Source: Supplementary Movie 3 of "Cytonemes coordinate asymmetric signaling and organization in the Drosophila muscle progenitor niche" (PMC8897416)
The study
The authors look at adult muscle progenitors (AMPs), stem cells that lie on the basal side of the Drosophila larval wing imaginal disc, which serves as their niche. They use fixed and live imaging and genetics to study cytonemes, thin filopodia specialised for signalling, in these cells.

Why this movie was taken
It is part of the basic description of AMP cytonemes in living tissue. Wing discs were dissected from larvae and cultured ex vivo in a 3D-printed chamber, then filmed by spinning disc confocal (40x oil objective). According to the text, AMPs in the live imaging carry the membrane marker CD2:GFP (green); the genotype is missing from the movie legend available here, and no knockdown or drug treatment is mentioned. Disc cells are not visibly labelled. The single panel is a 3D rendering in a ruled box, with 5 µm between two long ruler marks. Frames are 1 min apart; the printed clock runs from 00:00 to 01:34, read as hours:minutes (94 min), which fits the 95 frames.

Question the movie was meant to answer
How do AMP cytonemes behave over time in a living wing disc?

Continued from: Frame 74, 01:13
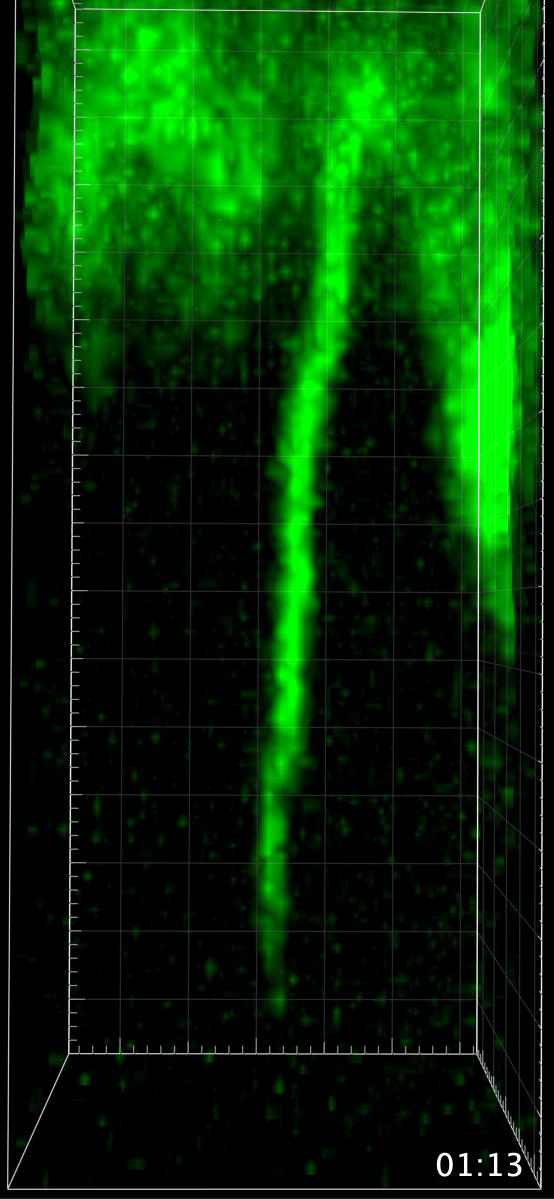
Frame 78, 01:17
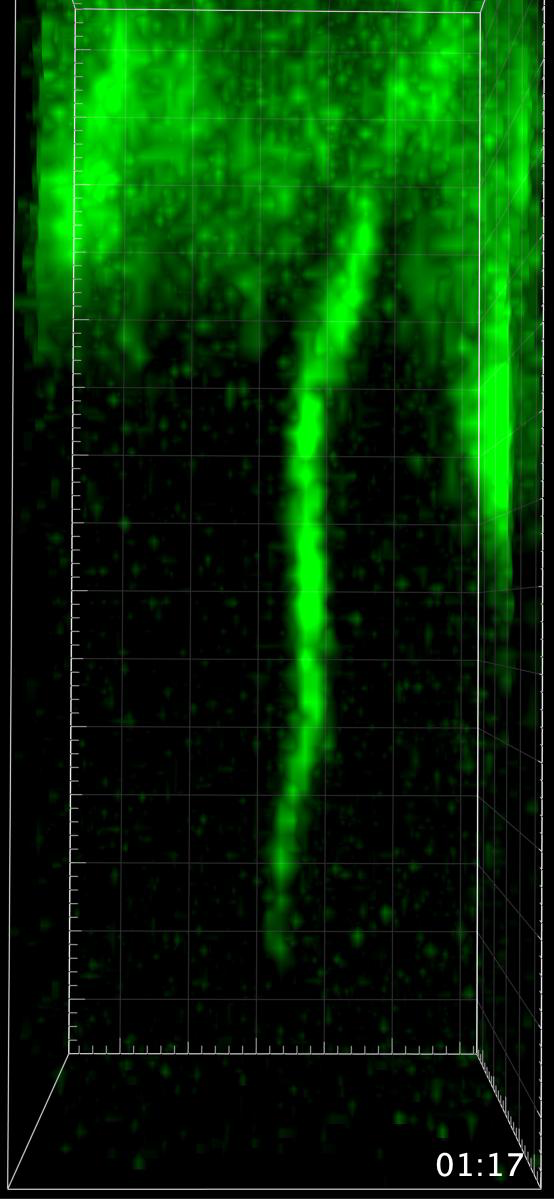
The AMPs let their longest cytoneme slacken and shorten slightly, after it had straightened over the previous few minutes. Its tip falls back about 2 µm, mostly between 74 and 76 minutes, then holds. Over the same minutes the proximal third bends again and the mid-shaft bows sideways by about 0.5–1 µm, giving a shallow S, while the tip moves sideways very little. Some of the lost reach may therefore come from bending rather than disassembly. A drop in tension, or base and tip being brought closer by tissue movement, would produce this shape, though force is not measured.

The bright link to the mass dims from 75 minutes, and by 77 the shaft appears to start about 4 µm farther out, amid diffuse AMP membrane. An earlier fade of this base reversed, so thinning or a shift in depth is likelier than detachment, but detachment cannot be excluded yet.

The second process's spindle looks narrower, but the volume edge still clips it.

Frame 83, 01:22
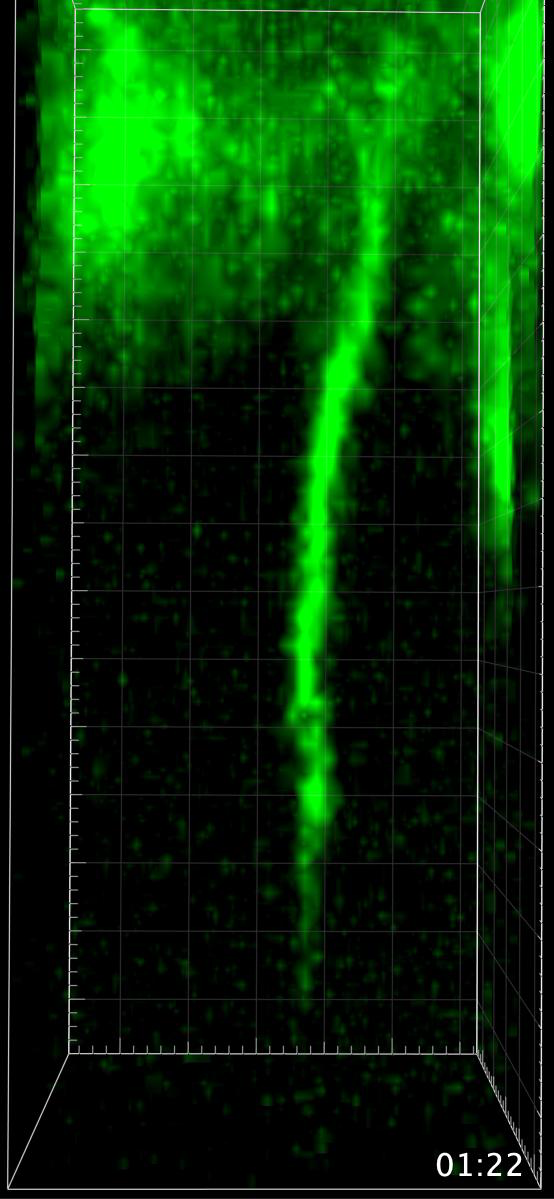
The AMPs straighten and re-extend their longest cytoneme, so the slack of the previous minutes was reversible. The faint tip regains about 1.5 µm by 78 minutes, then fluctuates with no clear further advance. The shallow S opens into a gentle curve over several minutes as the tip moves sideways by about 1 µm. Recovered tension or tissue movement separating base and tip would fit, with some actin-driven growth possible.

The shaft also becomes traceable roughly 2 µm farther back, as a thinner, dimmer strand among the AMPs. This weakens the possibility of detachment raised at 77 minutes and favours thinning or a shift in depth. By 82 minutes, membrane looks uneven along the distal shaft, with a small swelling ahead of a thin tip, perhaps membrane moving along it.

From about 79 minutes, two separate parts of the mass brighten strongly, probably cell bodies shifting into the imaged depth. The second process narrows and appears slightly shorter, but remains clipped.

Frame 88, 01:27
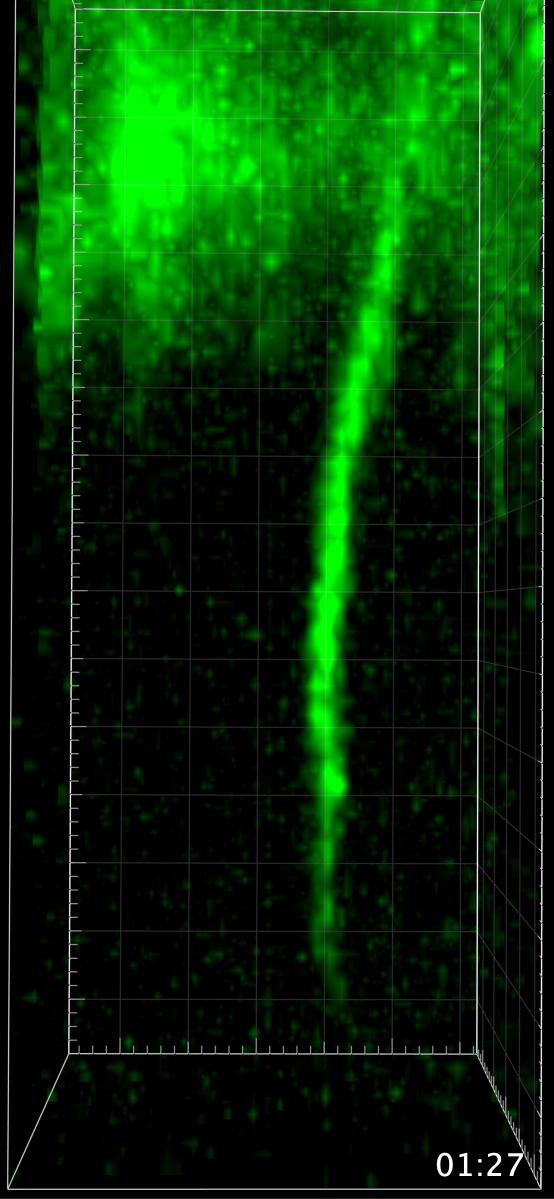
The AMPs keep their longest cytoneme extended and continuous while the second process disappears from view, probably carried out of the imaged volume. The second process's spindle drops sharply in brightness between 83 and 84 minutes, partly reappears at 85–86, and is a faint streak by 87. It fades in place, and the bright AMP membrane behind it fades too, so drift past the volume edge fits better than retraction, though some withdrawal could be hidden. The longest cytoneme and the remaining bright AMP region shift about 1 µm in the same direction, supporting tissue movement.

The longest cytoneme's tip changes reach by only about 1 µm, within its usual fluctuation, and its thin distal part becomes fuller by 87 minutes. Membrane spreading outward along the process would fit. The distal swelling shows no steady outward travel, which weakens the earlier suggestion of membrane moving as a packet. A faint, short projection beside this cytoneme is visible at 83–86 minutes, then dims without becoming a long process.

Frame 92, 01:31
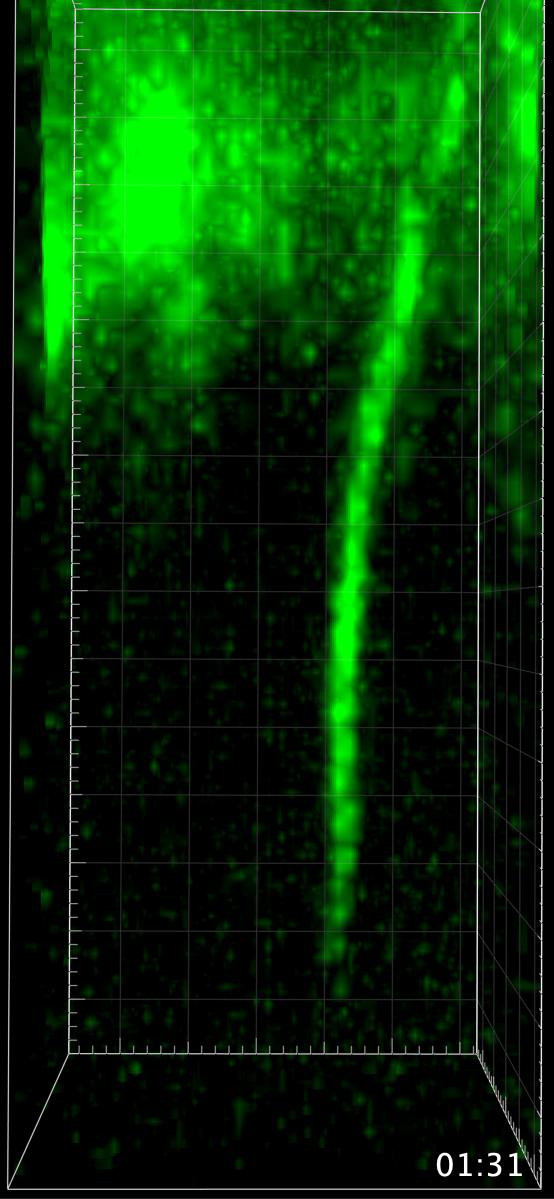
The AMPs hold their longest cytoneme at nearly full reach while it is displaced bodily and its bend eases. The base and mid-shaft shift sideways by about 0.5–1 µm, mostly from 88 to 91 minutes, while the faint tip moves less and loses up to about 1.5–2 µm by 90 minutes, then partly recovers. The proximal shaft kinks at 89–90 minutes and straightens by 91, which fits a flexible process whose base is being moved.

The brightest AMP region does not follow this shift, so uniform tissue drift, which I favoured at 87 minutes, cannot explain it alone; local movement of the parent cell or its neighbours is likelier. By 91 minutes a bright streak among the AMPs lies roughly in line with the base, perhaps the cytoneme's continuation toward its cell body, though an overlapping cell edge is possible.

The distal shaft brightens at 89, dims at 90 and brightens again at 91 without the tip advancing. Such rapid flicker is too brief to show lasting membrane delivery; shifting membrane or a slight tilt in depth would both produce it. The second process does not return.

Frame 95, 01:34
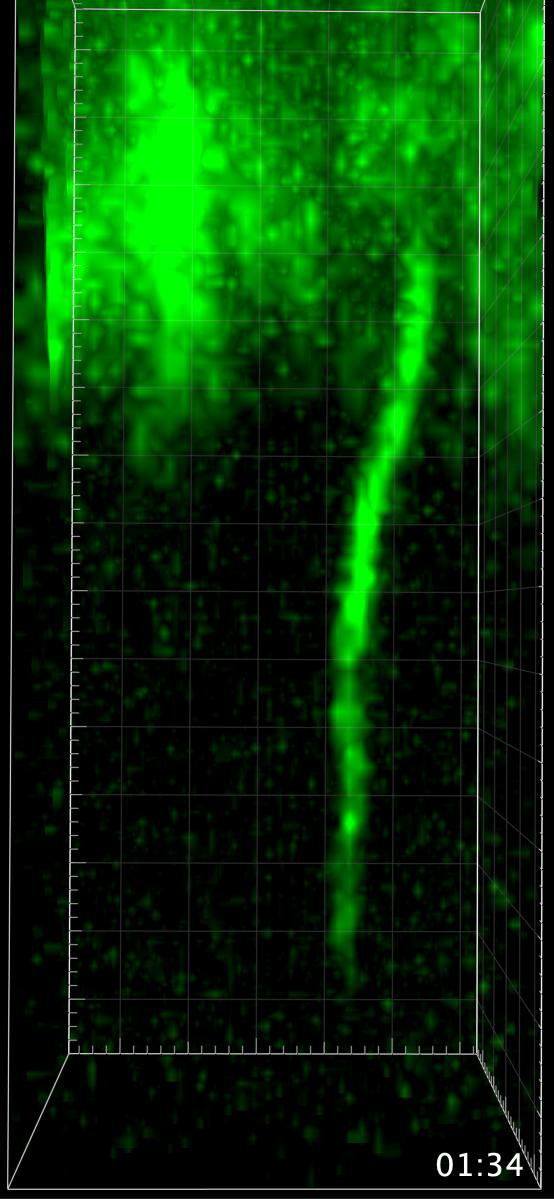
The AMPs end the movie with their longest cytoneme still extended about 25 µm. Its faint tip holds its reach to within about 1 µm, while the bright membrane behind it shrinks back: the shaft dims slightly from 92 and more clearly at 94, leaving a thin, uneven distal strand with one small bead. Membrane shifting within a maintained process would fit, though a distal tilt in depth could contribute to a drop this late and brief.

The visible base fades by about 2–3 µm where it enters the AMPs, as it has done reversibly before. The streak I suggested was its continuation toward the cell body vanishes by 92 minutes, so that link is weakened. At 94 the brightest AMP region abruptly extends outward by about 2 µm, too suddenly to distinguish protrusion from entry in depth.

Over 94 minutes, this cytoneme lengthens and then persists while bending and probing, the second process repeatedly extends and retracts, and short projections come and go. The front of the AMP mass has also moved roughly 8 µm toward the tip, about half of it since 45 minutes, so the cytoneme now runs partly alongside other AMPs or their protrusions. Long life would suit sustained niche contact, but neither contact nor signalling is shown here.

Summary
AMPs are muscle stem cells on the basal wing disc. In other work the disc supplies them with FGF (PMC8021398), and they take up Wingless through cytonemes, actin-based processes that touch signal-producing cells (PMC4423120). Here CD2:GFP shows AMP membrane only. At 00:00 a slender process already reached 16–18 µm from the AMP mass, beside a broader projection that resolved into a second long process. From about 00:27 a faint beaded thread advanced beyond the slender process at around 1 µm per minute, reaching nearly its final extent by 00:36–00:39. By 00:45 it was nearly continuous, giving a cytoneme of about 25 µm that filled in by 00:58. Its tip held nearly that position to 01:34, fluctuating by a few micrometres, while its shaft thickened, bent and straightened. The front of the AMP mass moved about 8 µm toward the tip over the movie. The second process shortened at 00:34–00:38, lengthened at 00:50, retracted by 00:55 and probably left the imaged volume by 01:27. A short projection between them brightened at 00:28–00:29 and was almost gone by 00:44. Neighbouring processes therefore had different lifetimes, probably set by local actin turnover and adhesion, neither of which is labelled.

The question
Partly answered. AMP cytonemes are dynamic, but at least one is long-lived. It was present throughout, extended mainly at 00:27–00:39, and was then maintained to 01:34 with only small tip fluctuations (compare 00:00, 00:38, 00:58, 01:34). The second process repeatedly extended and retracted, with graded loss of roughly 1.5 µm per minute at 00:53–00:55. Short projections came and went within minutes to tens of minutes (00:15–00:44, again at 01:02–01:06). The sample is only a few processes in one region. Perspective makes lengths approximate, background speckle rises through the movie so faint tips are uncertain by a few micrometres, and movement in depth and clipping at the volume edge obscure several apparent changes. Lifetime distributions, targets, contacts and signalling are not shown, nor is whether persistence depends on contact.

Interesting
1. The longest cytoneme shifted about 1.5 µm to one side by 00:30, then was carried steadily back, for a net sideways displacement of roughly 7 µm by 01:34, tip included, with little loss of reach after 00:45. The second process moved the same way while it was visible, so tissue movement probably contributes. The cytoneme's target may move with it, or it may be stiff enough to need no anchor. The displacement is clear; the cause is not. Labelling disc membranes, using a contact reporter such as GRASP, and severing the process by laser to look for recoil would separate these.

2. A thin, beaded thread preceded the thicker distal shaft by several minutes or more (00:30 to 00:58). Pioneer filopodia might be joined by others, or membrane may flow along one process. Confidence is moderate, because depth changes could mimic the filling; late brightness changes (01:28–01:34) flicker from minute to minute and add little. Single-cell labelling, an actin marker and photobleaching would test it.

3. The second process thickened as it shortened (00:34–00:38, 00:51–00:55), suggesting membrane gathers in the shaft. Confidence is low to moderate; volumetric measurement of total membrane signal would test it.

